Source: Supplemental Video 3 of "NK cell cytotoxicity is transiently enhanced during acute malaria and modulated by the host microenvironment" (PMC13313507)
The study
The authors follow natural killer (NK) cells from patients with Plasmodium falciparum malaria, sampled during illness and up to 12 months after treatment. In one assay, sorted NK cells are put with A498 human kidney carcinoma target cells in microwells and filmed to see how they touch and kill them.

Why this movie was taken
It is an example of the contact types scored in the assay. Targets are relatively large and carry a GFP plus mCherry reporter, so their cytoplasm looks yellow. Granzyme B cleavage would let mCherry (red) enter the nucleus; caspase-8 cleavage would let GFP (green) enter. NK cells are small and unlabelled. Panels: fluorescence (left), brightfield (middle), merge (right). Printed letters: A, migration (an NK cell with a single contact); B, stable (contact for more than 2 frames, about 10 min); C, anchor (anchor-point contact). Wide-field, 10x objective, one image every 5 min; the clock runs from 00:00:00 to 02:20:00 (h:min:s). No scale bar. The donor, sampling time and stimulation are not stated.

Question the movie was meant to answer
How do individual NK cells contact the target cells, where, and for how long?

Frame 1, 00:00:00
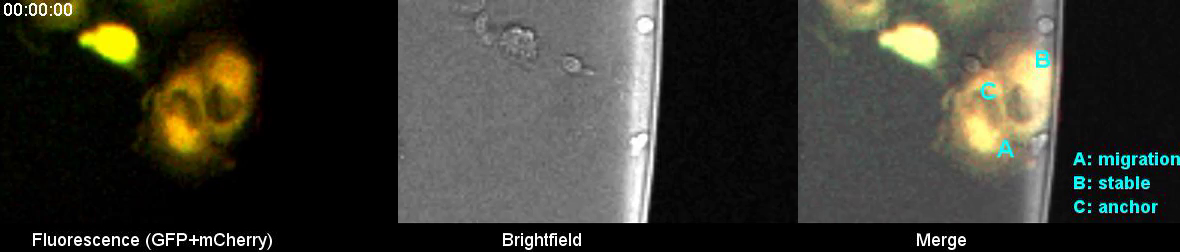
The system is a killing assay between small, motile NK cells and large, adherent A498 carcinoma cells. An NK cell crawls, touches a target and weighs activating against inhibitory receptor signals. It may then move on, remain tethered, or build a synapse. From a synapse it can deliver perforin and granzyme B, or engage death receptors that activate caspase-8. A nuclear export signal keeps each fluorescent protein in the cytoplasm until the matching protease cuts it free, and the freed protein then diffuses into the nucleus in about a minute (design described in PMC6092488). Here, mCherry entering the nucleus would report granzyme B, and GFP would report caspase-8. The movie asks where NK cells touch and how long they stay.

At the start, two neighbouring targets hold both reporters in their cytoplasm around dark nuclei, so neither protease has detectably acted. They are spread so thin that brightfield barely shows them. A small unlabelled cell, probably an NK cell, lies at their upper border with a thin tail, a shape typical of a crawling lymphocyte. Other small cells sit along the well wall, one beside the pair. One frame cannot establish contact type.

A third target is compact, very bright and rough-surfaced, with one protrusion left, and a small unlabelled cell lies against that side. In the study's companion killing films, struck targets collapse into bright, rough bodies like this, so it may already be dying. Its saturated signal hides its nucleus, so neither the protease nor the attacker can be read.

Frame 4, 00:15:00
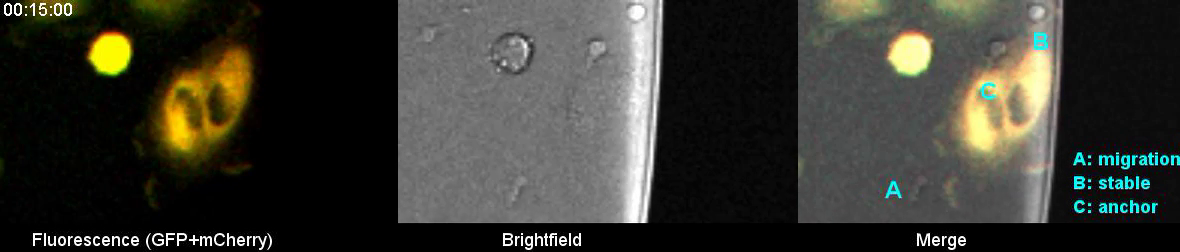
The NK cells now separate by behaviour. Cell A, compact beside the pair at first, stretches across the lower border of the targets by 5 min, has moved beyond their bright bodies by 10 min, and is farther away at 15 min. This fits a brief scan in which activating signals probably never outweighed the drive to crawl. Cell C stays near the upper border while rounding, elongating and shifting slightly, as expected if a small adhesion tethers a motile body. Cell B is not yet settled: it moves along the wall away from the pair by about one cell diameter by 10 min and is still off the bright bodies at 15 min. Any contact so far could only be with thin lamella.

Both target nuclei stay dark, so neither protease has detectably acted. Faint, shifting reporter-filled arcs beyond the bright bodies are probably ruffles of a thin lamella, so the targets extend farther than they appear.

The very bright target withdraws its protrusion and becomes nearly spherical within 5 min, while the small cell that lay against it moves off. Its surface stays rough, as in a blebbing cell, and it keeps its reporters, so its membrane has not grossly ruptured. Death after a hit delivered before filming would fit best; mitotic rounding is less likely but not excluded.

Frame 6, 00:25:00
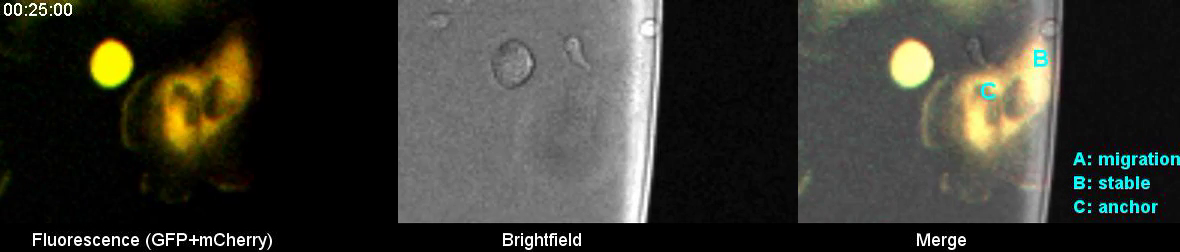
Cell C now shows what an anchor contact looks like. It is rounded with a short stub at 15 and 20 min, then by 25 min its body extends away from the targets while a thin tail still points back to their upper border. This resembles the phase scored elsewhere as attachment, when an NK cell stays fixed to a target but visibly tries to migrate away (PMC3945532). Probably a small adhesion, perhaps LFA-1 on ICAM-1, holds the rear while actin-driven crawling pulls the front away. Such a narrow contact need not be a full synapse. Cell A has crawled on and left the view by 25 min. Cell B comes back along the wall by 20 min and then holds its place, while the right target pushes a tapering tip along the wall toward it. Contact between the two therefore becomes plausible from about 20 min, brought about partly by the target.

The left target's scattered edge ruffles join into one continuous arc by 25 min, supporting an active lamella and a protrusive edge. Both nuclei remain darker than the cytoplasm, so there is no clear protease signal. The rounded target loses its surface roughness and becomes slightly oval but stays reporter-filled, so blebbing has paused and the membrane still holds; a slow death remains likelier than mitosis.

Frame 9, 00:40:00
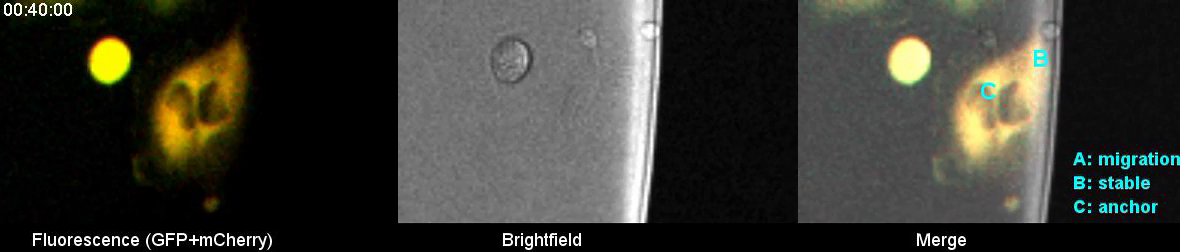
Cell C stays tethered while its body keeps remodelling. The trailing extension shortens by 30 min, the cell is compact and refractile at 35 min, and a faint body with a short tail reappears by 40 min. Its tail end now lies somewhat nearer the well wall, so the foothold has probably been released and remade within five minutes. Actomyosin contraction probably pulls the rear in while a small adhesion limits travel. At 40 min the body lies beyond the target's bright cytoplasm but the tail end overlaps its edge, so C is probably holding the target itself rather than only the glass. Cell B barely moves at the wall for another 15 min, consistent with its stable contact, though neither shape nor duration proves lytic signalling.

The left target's lamellar arc moves slightly outward and fades at 30 min, then breaks up, so it was a brief protrusion rather than lasting spreading. The lower ruffles condense into a streak, then a spot, probably as that edge folds or retracts. Both nuclei stay dark: contact has produced no detectable protease signal. The rounded target keeps its reporters and does not divide.

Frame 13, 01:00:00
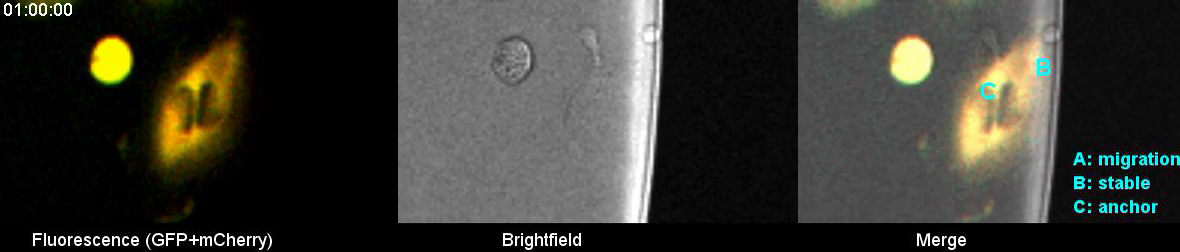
Cell C now gives its clearest evidence of an anchor contact: its body swings while the tail tip stays at almost exactly one point on the targets' bright upper border from 40 to 60 min. The body lies beyond that point at 45 min, rises away and fades by 50, flattens beside it at 55, then extends away again at 60. A small adhesion probably holds the uropod while the actin-rich front keeps trying new directions. Cell B stays rounded at its place by the targets' tip, showing persistence without such pivoting.

The left lamella pushes out as a broad arc by 50 min, then breaks up by 55, so it cycles between protrusion and collapse. The bright bodies and both nuclei narrow within one outline. The cleft and seam seen between them in the first half hour still favour two overlapping cells, although this smooth outline alone would also fit one binucleate cell. The dimly filled parts of the nuclei may be overlying cytoplasm; neither reporter clearly enters.

The rounded target grows more granular without dividing, which fits a deteriorating cell better than a mitotic one.

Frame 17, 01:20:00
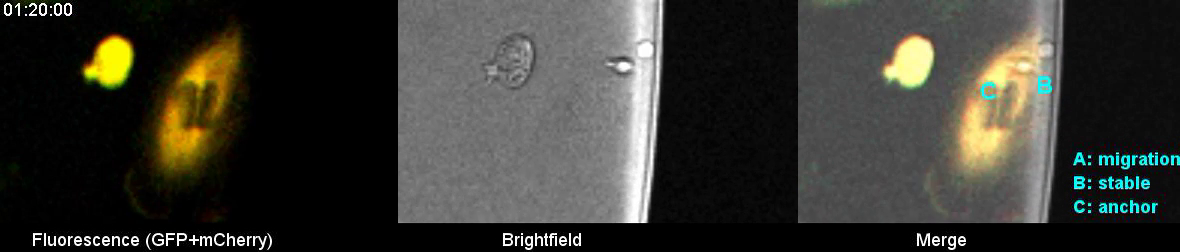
Cell C keeps its foothold while its body swings around it, strengthening the anchor reading. The faint body stays beyond the targets' upper border at 65 min, leans toward the wall by 70, and is a small round head on a straight tail at 75. By 80 it is a compact, refractile spindle over the bright cytoplasm beside B. From 70 to 80 the tail tip barely moves, so rear adhesion probably holds while the actin-rich front reorients. The overlap may widen contact, but need not mean a synapse.

Cell B slides along the wall by 70 min and partly returns, so its persistent contact is not completely fixed. Both nuclei still exclude most reporter, and the lower lamella pushes out a new arc by 80 min: no visible sign of killing.

The round target grows a reporter-filled bulge from 65 min, which becomes a necked knob by 80. Most ordinary blebs retract within minutes, so renewed protrusion or stress-related blebbing is likelier; its membrane still retains the reporters.

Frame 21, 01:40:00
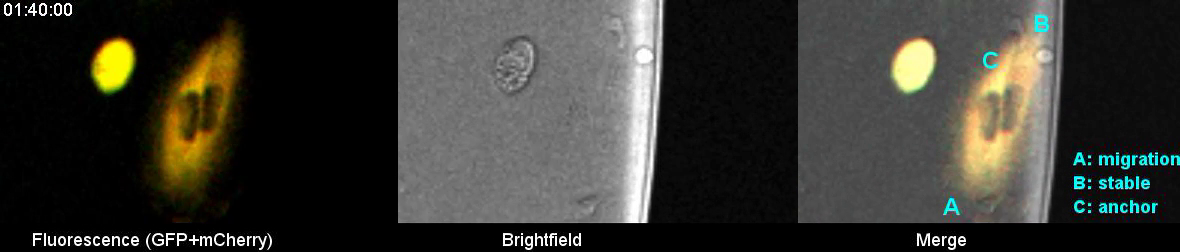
An NK cell labelled A now scans the targets' lower end while C keeps its hold on the upper one. The A cell lies low by the well wall at 90 min, is beneath the lower border by 95 and is flatter there at 100. It may be the earlier A returning or another cell.

Cell C stretches along the wall just below B at 85 min, with a process at each end. By 90 min it has swung back beyond the upper border, and at 95 it is a round head on a tail pointing to the target. Its tail end has moved by about one NK-cell diameter between 80 and 85 min, toward B and the wall, and then stays near this new place to 100 min. The foothold therefore seems to step between sites, probably by releasing one adhesion and making another. Cell B hardly moves.

Both nuclei stay dark, so these long contacts still produce no detectable protease signal. The round target draws its knob in to a point by 85 min and absorbs it by 90. That reversal suggests a cortex that can still contract, with no fragment shed. It does not show a healthy cell, because blebs of dying cells can also retract.

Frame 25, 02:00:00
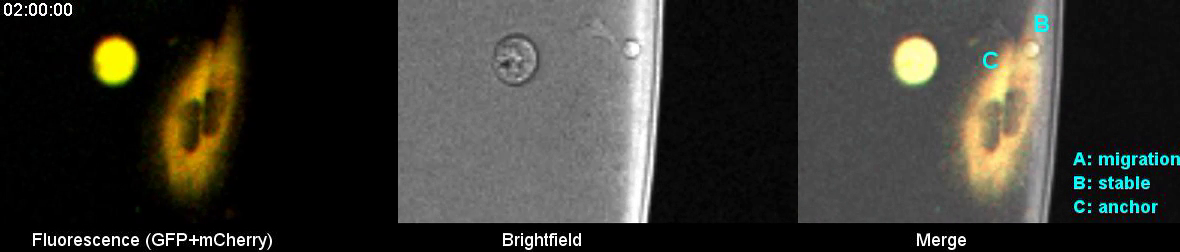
Cell A finishes another short scan while B and C keep long contacts, so three ways of sampling the same targets run side by side. A contracts from flat to compact at the targets' lower end by 105 min and is down by the well wall at 110. It cannot be resolved at 115 or 120, so it probably never received a strong enough stop signal.

Cell C shortens and turns refractile by 110 min, extends away as a head on a tail at 115, then flattens into a faint, branched shape at 120. Its tail end stays near the upper border, so a rear adhesion probably still holds while the front reorganises. Cell B, still round, moves slightly off the wall and by 120 min overlaps the target's cytoplasm, its closest apposition so far.

Both nuclei still exclude most reporter. A notch at the upper border by 120 min, between two separate tips, supports two overlapping targets. The separate target changes from an oval to a near-sphere, its granules clustering centrally into a dark clump. Loss of cytoskeletal shape in a dying cell could do this; mitotic rounding is less likely so long after it first rounded.

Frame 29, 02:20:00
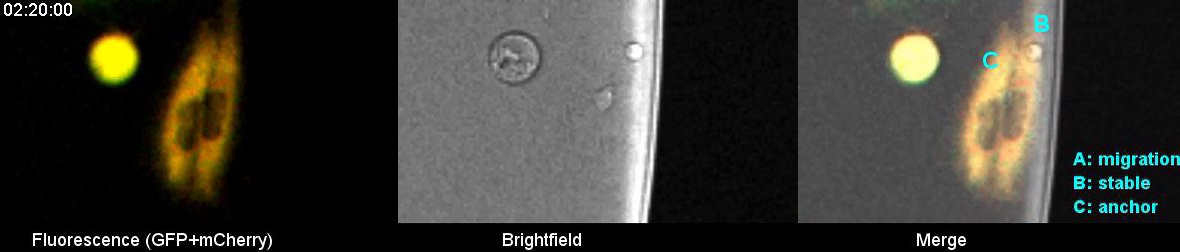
An NK cell labelled A makes another brief scan, this time across the target bodies. It is stretched over the outer flank at 125 min, lies over the lower cytoplasm near the nuclei at 130, and is labelled at the lower end at 135, though hardly resolved. Activating signals probably never halted it. C is round with a process toward B at 125, stretched along the wall above B at 130, and a head on a tail at 135, its tail end still near the same place. By 140 that place is empty and a compact cell lies over the targets near their nuclei. This is probably C, having let go of its foothold and crawled inward, but a returning A is possible. B remains at its site.

Both nuclei still exclude most reporter, so even B's long contact produces no detectable granzyme B or caspase-8 signal within 140 min. A cleft opening at the lower end by 140 further supports two overlapping targets.

The spherical target widens by about a tenth in brightfield over these 20 min but keeps its reporters. Swelling and blebbing are used elsewhere as visible signs of target death (PMC3945532), so osmotic swelling of a dying cell before it leaks is the likeliest reading. Prolonged mitosis is not excluded, since its nucleus is hidden.

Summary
Small NK cells crawl over large A498 targets, and adhesion and receptor signals probably decide whether each one moves on or stays. Cell A crosses the lower border of the paired targets at 5-10 min and has left by 25. Cells labelled A scan again at about 95-105 and 125-135 min, though they may not be the same individual. Cell B first shifts along the well wall and back, then from about 20 min stays rounded near the targets' upper end as a target tip grows toward it. Cell C stays near the upper border until 135 min, its body swinging around a tail foothold that holds for 10-25 min or more at a time and occasionally steps to a new site. A compact cell over the targets at 140 min is probably C, released and moved inward.

The targets' thin lamella protrudes and collapses repeatedly, then the pair narrows into a spindle along the wall; clefts early and late favour two overlapping cells. Their nuclei still exclude most reporter, so neither granzyme B nor caspase-8 activity is detectable. A separate target, touched by a small unlabelled cell at 0 min, collapses into a sphere, extrudes and reabsorbs a knob at 65-90, and finally swells without dividing. It is probably dying.

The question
The movie answers this partly. NK cells contact the same targets in three ways: A passes along the lower margin and flank for roughly 5-15 min per visit; B stays at the upper end for about two hours from 20 min, with clear overlap only later; and C pivots at the upper border for roughly two hours. The 40 to 60 min frames best show C's tether, 100 min shows A's scan, and 20 through 140 show B's persistence.

Contact area and true attachment remain unresolved, because NK cells are unlabelled, the lamella is dim and the wall hides detail. Five-minute sampling makes durations approximate and identities uncertain. One example per type, classified by printed letters, cannot give frequencies or show how malaria affects them.

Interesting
1. Long contact occurs without a protease signal. B and C may lack activation, be inhibited, or the targets may resist. In both nuclei each reporter stays at roughly a fifth to a half of the cytoplasmic level with no rise; in the companion granzyme B film, nuclear mCherry rises clearly within 5 min. In the companion death-ligand film, nuclear GFP builds over an hour or more, so a slower death after 140 min is not excluded. Imaging NK calcium, CD107a and perforin during contact would separate failed signalling from failed delivery.

2. C's foothold holds while its front reorients, then steps about one NK-cell diameter or less and holds again, with its end overlapping the target's edge. This matches the attachment phase described for NK cells that stay fixed to a target while trying to leave, which lasted on average 110 min for IL-2-activated but 14 min for resting cells (PMC3945532, other targets). Rear adhesion may let one NK cell resample a target without building a synapse. I am fairly confident of pivoting, but not of its molecular basis. Labelled LFA-1 and actin at 10-20 s intervals, with LFA-1 or ICAM-1 blockade, would test it.

3. The spherical target may be the one kill in view. It resembles the bright spheres into which killed targets collapse in both companion films, and a small cell leaves it within 5 min. I lean toward death begun before filming, but saturation hides its nucleus, so neither the route nor the killer is shown, and stalled mitosis or death without NK cells is possible. A shorter exposure, a DNA dye, annexin V and membrane-impermeant dye, compared with wells lacking NK cells, would distinguish these.

